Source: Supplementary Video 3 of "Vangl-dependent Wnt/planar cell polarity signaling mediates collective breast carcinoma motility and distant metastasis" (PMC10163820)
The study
The authors alter the levels of the membrane proteins Vangl1 and Vangl2, or add the ligand Wnt5a, in breast cancer cell lines, tumour organoids and mice, and test the effects on cell migration, Rho GTPase activity and metastasis.

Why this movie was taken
It is one of three matching videos (control and two independent Vangl2 shRNAs). Here human MCF7 breast cancer cells stably express shVangl2-2 (Vangl2 knockdown) and a membrane-associated RhoA CFP/YFP FRET biosensor. A confluent monolayer was scratched with a pipette tip at time zero and imaged by epifluorescence (20x) every 15 min for 12 h; the printed clock runs from 15 to 720 min. Left: greyscale image of the same field, apparently biosensor fluorescence (exact channel not stated). Right: YFP/CFP ratio map, colour bar 0.44 (dark blue) to 1.13 (yellow); higher ratio means more RhoA activity. Black is masked out: cell-free background and very bright specks. The scratch runs top to bottom. Scale bar 25 µm.

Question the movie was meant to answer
In Vangl2-knockdown cells, how is RhoA activity distributed across the monolayer relative to the scratch edge, and does it change over time?

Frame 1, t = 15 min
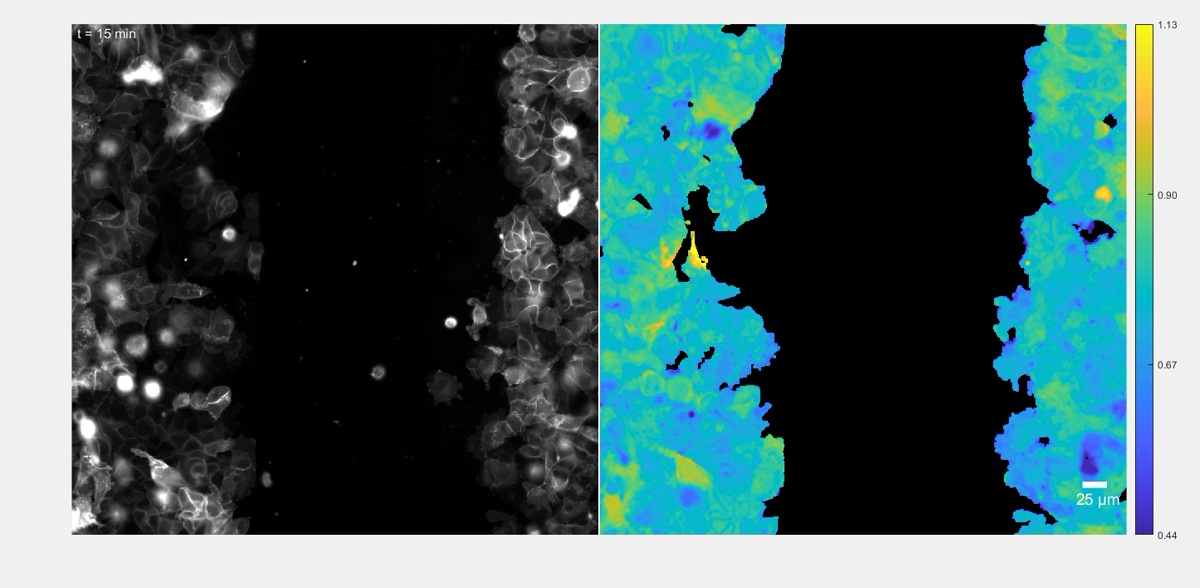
These MCF7 cells form an epithelial sheet, held together by cell-cell junctions, that has just lost its neighbours along two facing edges. RhoA is a membrane-associated switch: GEFs load it with GTP, GAPs turn it off, and active RhoA drives actomyosin contraction through ROCK and actin assembly through formins. In other migrating sheets, RhoA acts both in protrusions and in contractile cables or rears, so where it is active matters as much as how much. Vangl2, a planar polarity protein, could help bias that activity toward the free edge; this movie asks what pattern remains when it is depleted.

At 15 min the wound averages about 270 µm across, and its floor is not uniform. A straight-sided central strip, about 180 µm wide, is clean, while the border before the right margin still carries faint residue, probably left by removed cells; the pipette tip probably scraped the strip hardest. RhoA activity is a patchwork of mostly intermediate ratios, around 0.7 to 0.8, with scattered higher cells deep in the sheet and near the margin. Neither margin carries a continuous high-RhoA band: the lower left margin reads about 0.81 against 0.74 behind it, while the lower right margin, near 0.67, is below its interior. The extreme values beside the left-hand notch probably reflect damaged cells or weak signal. Without the control, none of this can yet be attributed to Vangl2 loss.

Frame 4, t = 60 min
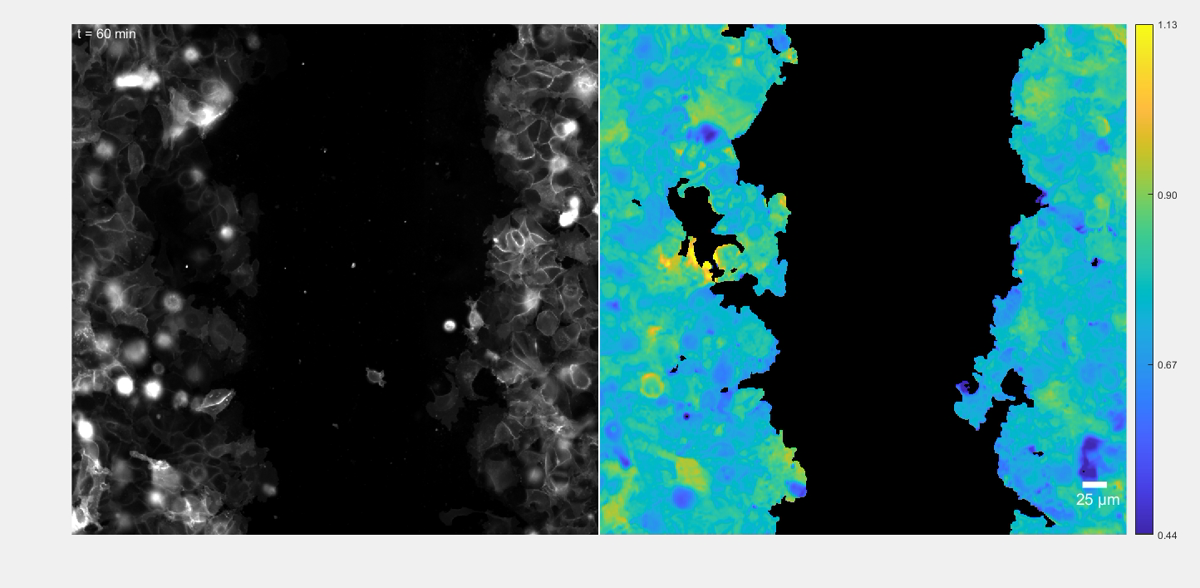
The cut edges have begun to move, mostly by marginal cells flattening and extending over the residue-covered border of the wound, which in other epithelia is driven by Rac-dependent lamellipodia. The upper right margin has gained roughly 15 µm and the lower left cells have fanned outward around a small low-ratio body that lay just ahead of them. Along mid-left, cells already reach the straight edge of the clean central strip and go no further, so the substrate, rather than the cells' motility, may be holding them there. On the right, a thinly spread cell already lying ahead of the sheet has joined it. Some apparent gain, including the filled left notch, is dim cells crossing the mask threshold. Behind the mid-left margin a spindle-shaped cell rounds up at 45 min, probably entering mitosis.

RhoA activity does not follow this advance in one consistent way. The lower left spreading front rises only slightly, from about 0.81 to 0.86, above the cells behind it as it was at the start; protrusive RhoA or edge tension could explain this. The lower right margin stays near 0.7, and the advancing upper right edge looks much like its interior. The interior patchwork is essentially unchanged, with no continuous band along either edge.

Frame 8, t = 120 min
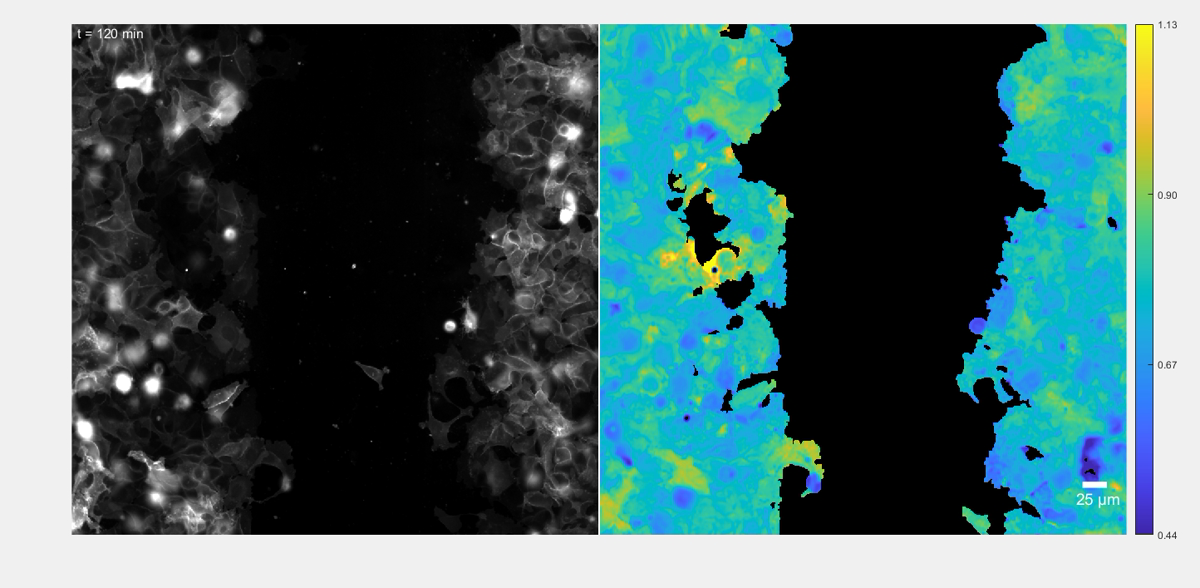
The two edges are advancing unevenly, with local groups of cells extending while their neighbours lag. The upper right margin gains another 10–15 µm; its outermost rim reads about 0.7 and the cells behind it 0.8–0.87. Most of the left margin barely moves, and much of it lies along the edge of the clean strip. The exception is the lower left front, where marginal cells push onto the strip, stretch into an arc around a cell-free hole and carry the small low-ratio body at its tip. That arc stays near 0.9, so its raised RhoA activity has lasted an hour, probably reflecting contractility in cells pulled between neighbours and free surface, although protrusive RhoA remains possible.

Behind the mid-left margin, the cell that had rounded divides: two round daughters are visible at 90–105 min and have begun to respread by 120 min. Rounded and dividing, it reads about 0.71–0.73, slightly below its surroundings, although cytokinesis needs RhoA. Within the gap, a lone cell elongates from a compact shape, showing that spreading does not require sheet contact; it is masked, so its RhoA activity is unknown. On the right, the apparent loss of the leading cell's lower arm is probably masking too, since it remains in the fluorescence image. Elsewhere the patchwork persists, and advance still occurs without a uniform RhoA gradient.

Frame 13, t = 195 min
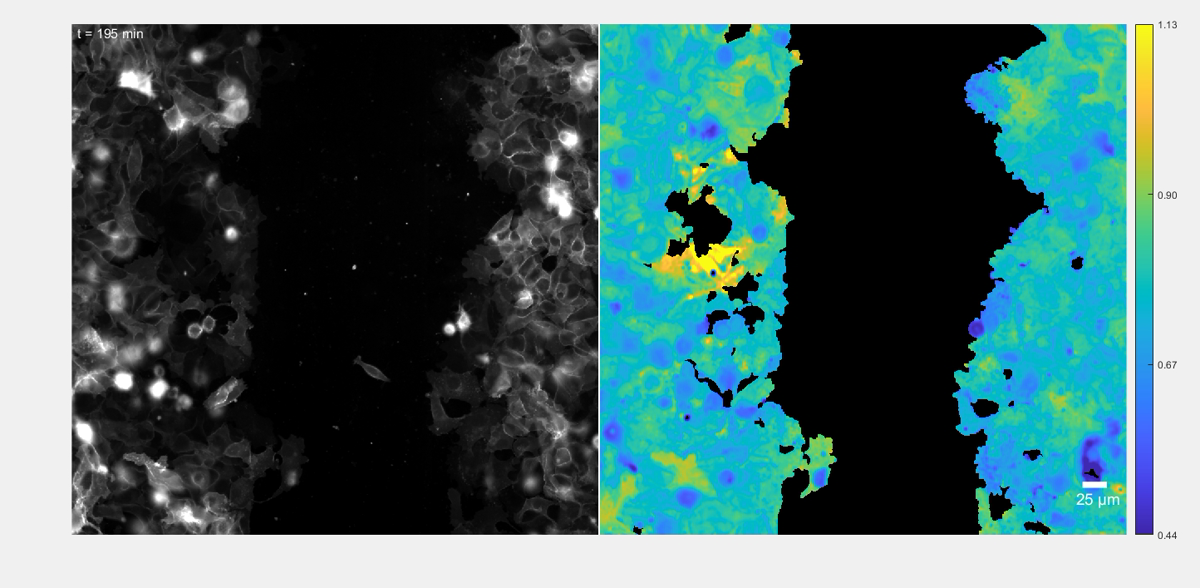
The sheet keeps closing unevenly, and a second cell divides just behind the left margin: it rounds up by about 135 min and becomes two round daughters by 180 min, with gaps opening beside it. Mitotic rounding and cytokinesis normally require RhoA, yet these bodies read only about 0.69–0.73, a little below their neighbours, perhaps because out-of-focus signal from thick, round cells hides a cortical or furrow pool.

The upper right margin gains roughly 30 µm, mostly late, as a broad, dim protrusion at 0.65–0.7 while cells behind it read 0.8–0.9. Here the leading edge has less RhoA activity than its followers, consistent with Rac-driven spreading, though late mask crossing exaggerates the jump. At lower left, the arc condenses into one flat leading cell, still joined to the sheet by thin bridges and carrying the small low-ratio body, and its ratio eases to about 0.86. Its neighbours have thinned or let go behind it, so it leads on weakened contacts.

In the dim patch inside the left sheet, ratios climb beyond 1.0 and spread along its border. Very faint cells fill this patch, so its masked centre is not an open hole, and ratios from such weak signal are unreliable; contractile cells could still contribute. There is still no continuous edge band, although the left margin now averages slightly above its interior.

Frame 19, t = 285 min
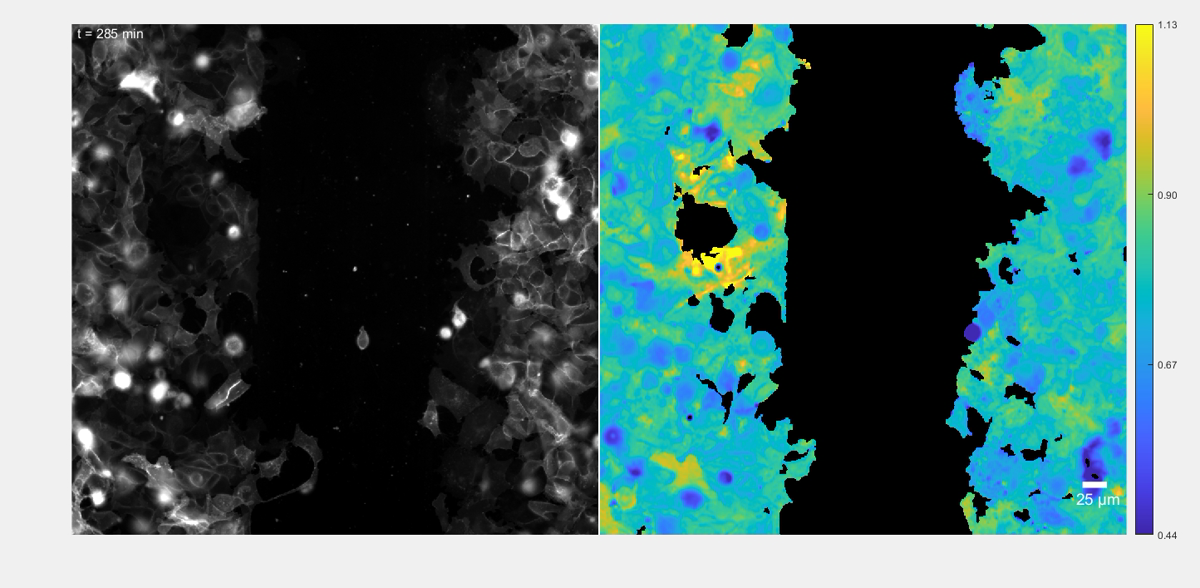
The sheet advances by cell-by-cell stretching more than by coordinated edge migration, and most of the closure is now over: the mean gap shrank by about 60 µm up to 195 min but by less than 10 µm since. At lower left, the leading cell pulls further away until only a thin tether and a curved body frame a widening hole, with ratios near 0.8–0.9 in the body and lower at the small object on its tip. It disappears from the ratio map after 255 min but persists in fluorescence, so this is masking, not retraction.

The upper right protrusion gains about 10 µm, reaches the edge of the clean central strip and stays near 0.65–0.7 while its followers read about 0.87, strengthening the case for a low-RhoA spreading front there. Much of the lower right margin also draws up close to that straight edge. The lone cell on the strip retracts, rounds at about 240–255 min, then re-extends and ends some 30 µm away, probably shifting between contraction and protrusion on a poor substrate. At mid-left, a marginal cell rounds up as an adjacent gap opens, perhaps before mitosis; it reads about 0.76.

Ratios rise towards 0.95–1.0 in upper left patches, and the dim left patch keeps its high-ratio rim. RhoA activity remains local, without a continuous edge band.

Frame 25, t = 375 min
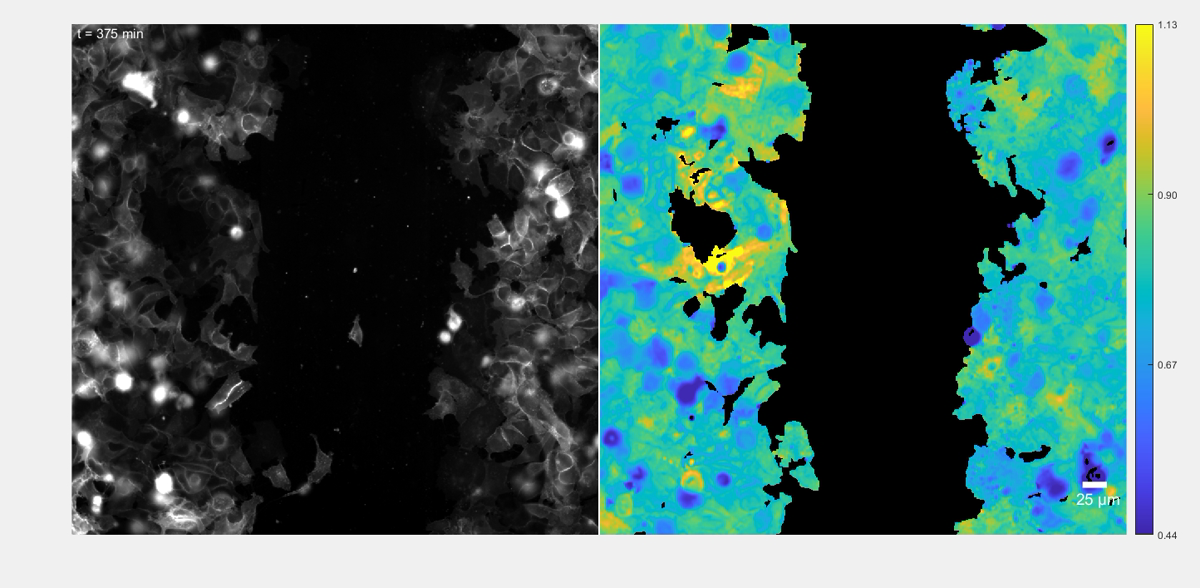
The sheet is still spreading piecemeal, but with little net closure, and its cells are loosening from one another: gaps behind the mid-left margin enlarge and open to the wound. At lower left the leading cell's tether thins and comes free of the margin around 315–360 min, and by 360–375 min its nearest companion has also separated, leaving two cells ahead of the sheet. Both are masked, so their RhoA activity is unknown. Beside them a very dim cell spreads out from the margin and reads about 0.82.

The upper left margin advances roughly 15–20 µm at 0.8–0.9, crossing onto the clean strip, whereas the slower upper right protrusion rises slightly to about 0.7–0.75. Spreading edges therefore have no single RhoA state.

The rounded mid-left cell divides: two bodies are visible at 315–330 min and the daughters spread by 360–375 min. It reads about 0.76–0.78 throughout, slightly below its surroundings, as the earlier dividing cells did. A cell in the lower left margin also rounds from about 345 min, near 0.71. Deeper at lower left, a star-shaped cell near 0.95 abruptly collapses into a bright, rounded body around 345–360 min, trailing thin retraction fibres; contractility could drive this, but death and mitotic rounding are indistinguishable here.

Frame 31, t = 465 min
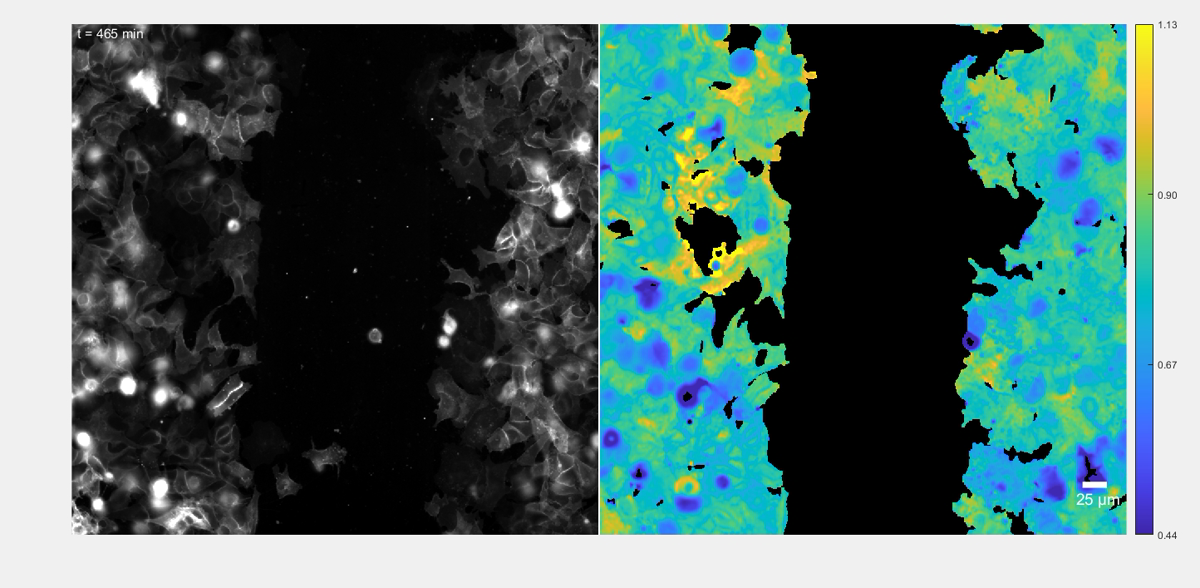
The sheet has stopped closing: the mean wound width is the same as at 375 min, and both margins lie largely along the edges of the clean central strip. At lower left the two separated cells stay ahead of the sheet. The leader draws in its long tail and gathers into a ruffled, spiky body by about 450 min, while its companion changes shape in place. The very dim cell beside them stays spread against the margin at about 0.83; it leaves the ratio map at 465 min without any change in fluorescence, so this is the mask dropping it, not detachment.

The lone gap cell rounds by about 405 min, stays round and shifts roughly 15 µm, which fits weak adhesion; mitotic rounding is possible, but no division is seen. The rounded cell in the lower left margin does divide, with paired daughters settling by about 450 min, again reading low, at 0.71–0.75. The star-shaped cell that collapsed stays round for over 100 min without dividing, with a rim above 0.95, which makes death or detachment more likely than mitosis.

The upper right protrusion gains only about 5–10 µm at about 0.75 ahead of patches near 0.9. At upper left, ratios rise locally to about 1.0. The outer 10 µm of the left margin now averages about 0.84 against 0.78 some 50–70 µm inside, a modest edge bias without rapid advance; the right margin shows almost none.

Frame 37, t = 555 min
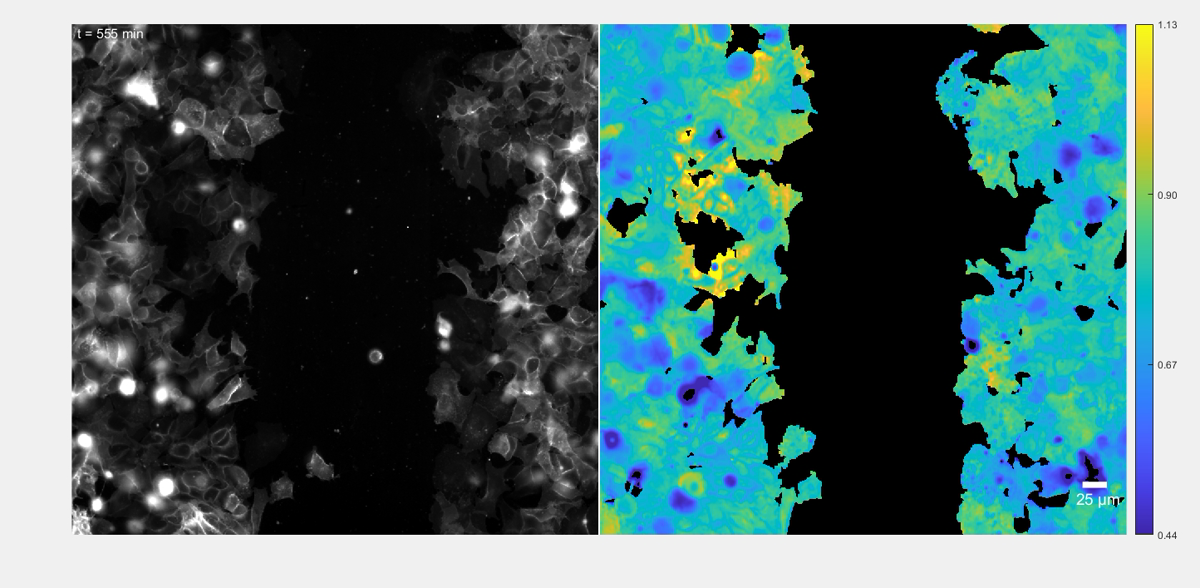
The sheet's contacts at lower left are intermittent rather than simply lost. The leader's former companion, separate since about 360 min, touches the sheet at 555 min, as a spindle-shaped marginal cell extends to meet it; it reads about 0.79. The very dim cell beside it flickers in and out of the ratio map while its fluorescence barely changes, and reads about 0.82 whenever measurable, like the sheet behind. So these front cells show no special RhoA state. The leader stays separate, compacts and drifts slightly back toward the sheet.

Elsewhere cohesion weakens. The last thin tether between two groups of mid-left cells breaks after 510 min, the notch between upper and mid-left margins opens into the wound, and small gaps multiply on the right, probably through junction loss or cell stretching. Most of the mid-left and lower right margins still stop at the edges of the clean strip. The upper right front gains only about 5 µm and now reads 0.74–0.79, closer to its followers, which ease to about 0.85. High-ratio stretches at the left margin shift, while parts of the dim patch's rim stay above 1.0. The lone cell moves roughly 20 µm along the gap, mostly rounded and without dividing. RhoA activity remains patchy.

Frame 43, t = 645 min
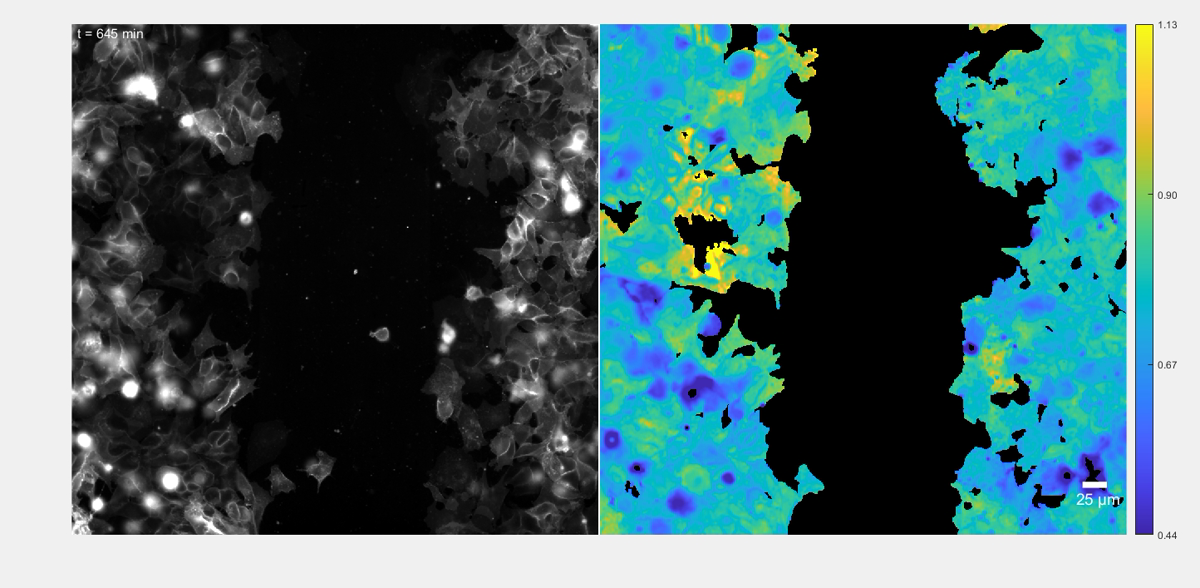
The sheet has stopped advancing, and its marginal cells now mostly rearrange in place. The upper right front holds its position at about 0.75–0.78, and its followers have eased to about 0.82, so the contrast between them has largely faded. The notch between the upper and mid-left margins narrows from about 615 min and gaps behind the mid-left edge close, while a cleft at lower right opens into the wound, so contacts are lost and regained locally.

On the right margin, a cell keeps a long process over the gap until 630 min; by 645 min it has withdrawn it and become a bright, rounded body trailing fine fibres. Retraction usually needs RhoA-driven contraction, yet this area stays near 0.7–0.78. RhoA activity can fluctuate within a minute at cell edges (fibroblasts, PMC4766498), so a brief pulse could fall between frames. The lone gap cell spreads spikes around 615–630 min, then compacts again, roughly 20 µm from its earlier position.

At lower left, the companion loses the sheet for a time, then touches it again at 615–645 min. The very dim cell leaves the ratio map from 585 min while still in place by fluorescence, so its absence is masking. High ratios persist around the dim left patch, and a spot beside the mid-left notch reaches about 1.0, but neither margin is high along its whole length.

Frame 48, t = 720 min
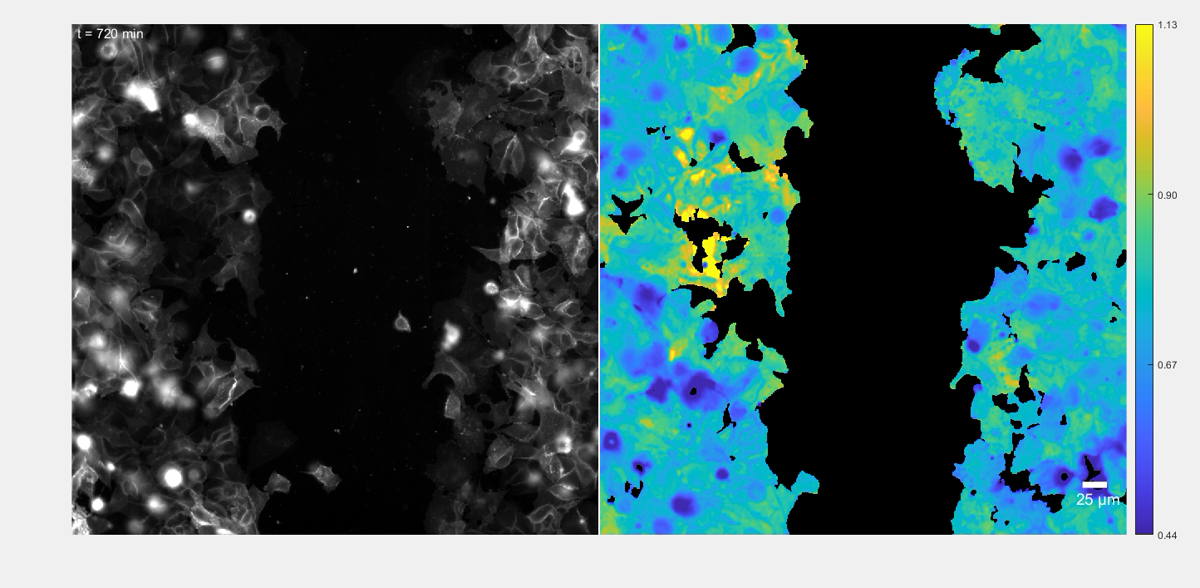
The sheet ends the 12 hours with its wound still open, roughly 140 µm wide at the upper right protrusion and about 200 µm on average, with no net closure since 375 min. Much of both margins still lies along the straight edges of the clean central strip, so a poor substrate probably limits advance as well as any defect in the cells. Rearrangement continues in place. One right-margin cell sends a pointed process into the gap from about 690 min and lengthens it by 720 min; its body stays near 0.75, so protrusion again needs no sustained rise in RhoA activity. Nearby, the cell that withdrew its process remains rounded without dividing. Behind them, gaps multiply and fissures spread, suggesting weaker junctions or uneven traction. The lone cell moves about 20 µm toward the right sheet, ending as a teardrop, while the lower left companion keeps changing shape beside the margin.

A spot beside the mid-left notch holds near 1.0, while an upper left lobe flickers with the mask and is probably weak signal. The upper right front, near 0.78, no longer stands below its followers. In this knockdown RhoA activity stays patchy, but a weak average bias toward the edge is present: the outer 10 µm reads about 0.81 on the left and 0.78 on the right, against 0.75 some 50 µm inside, partly because bright, rounded low-ratio bodies gather in the interior.

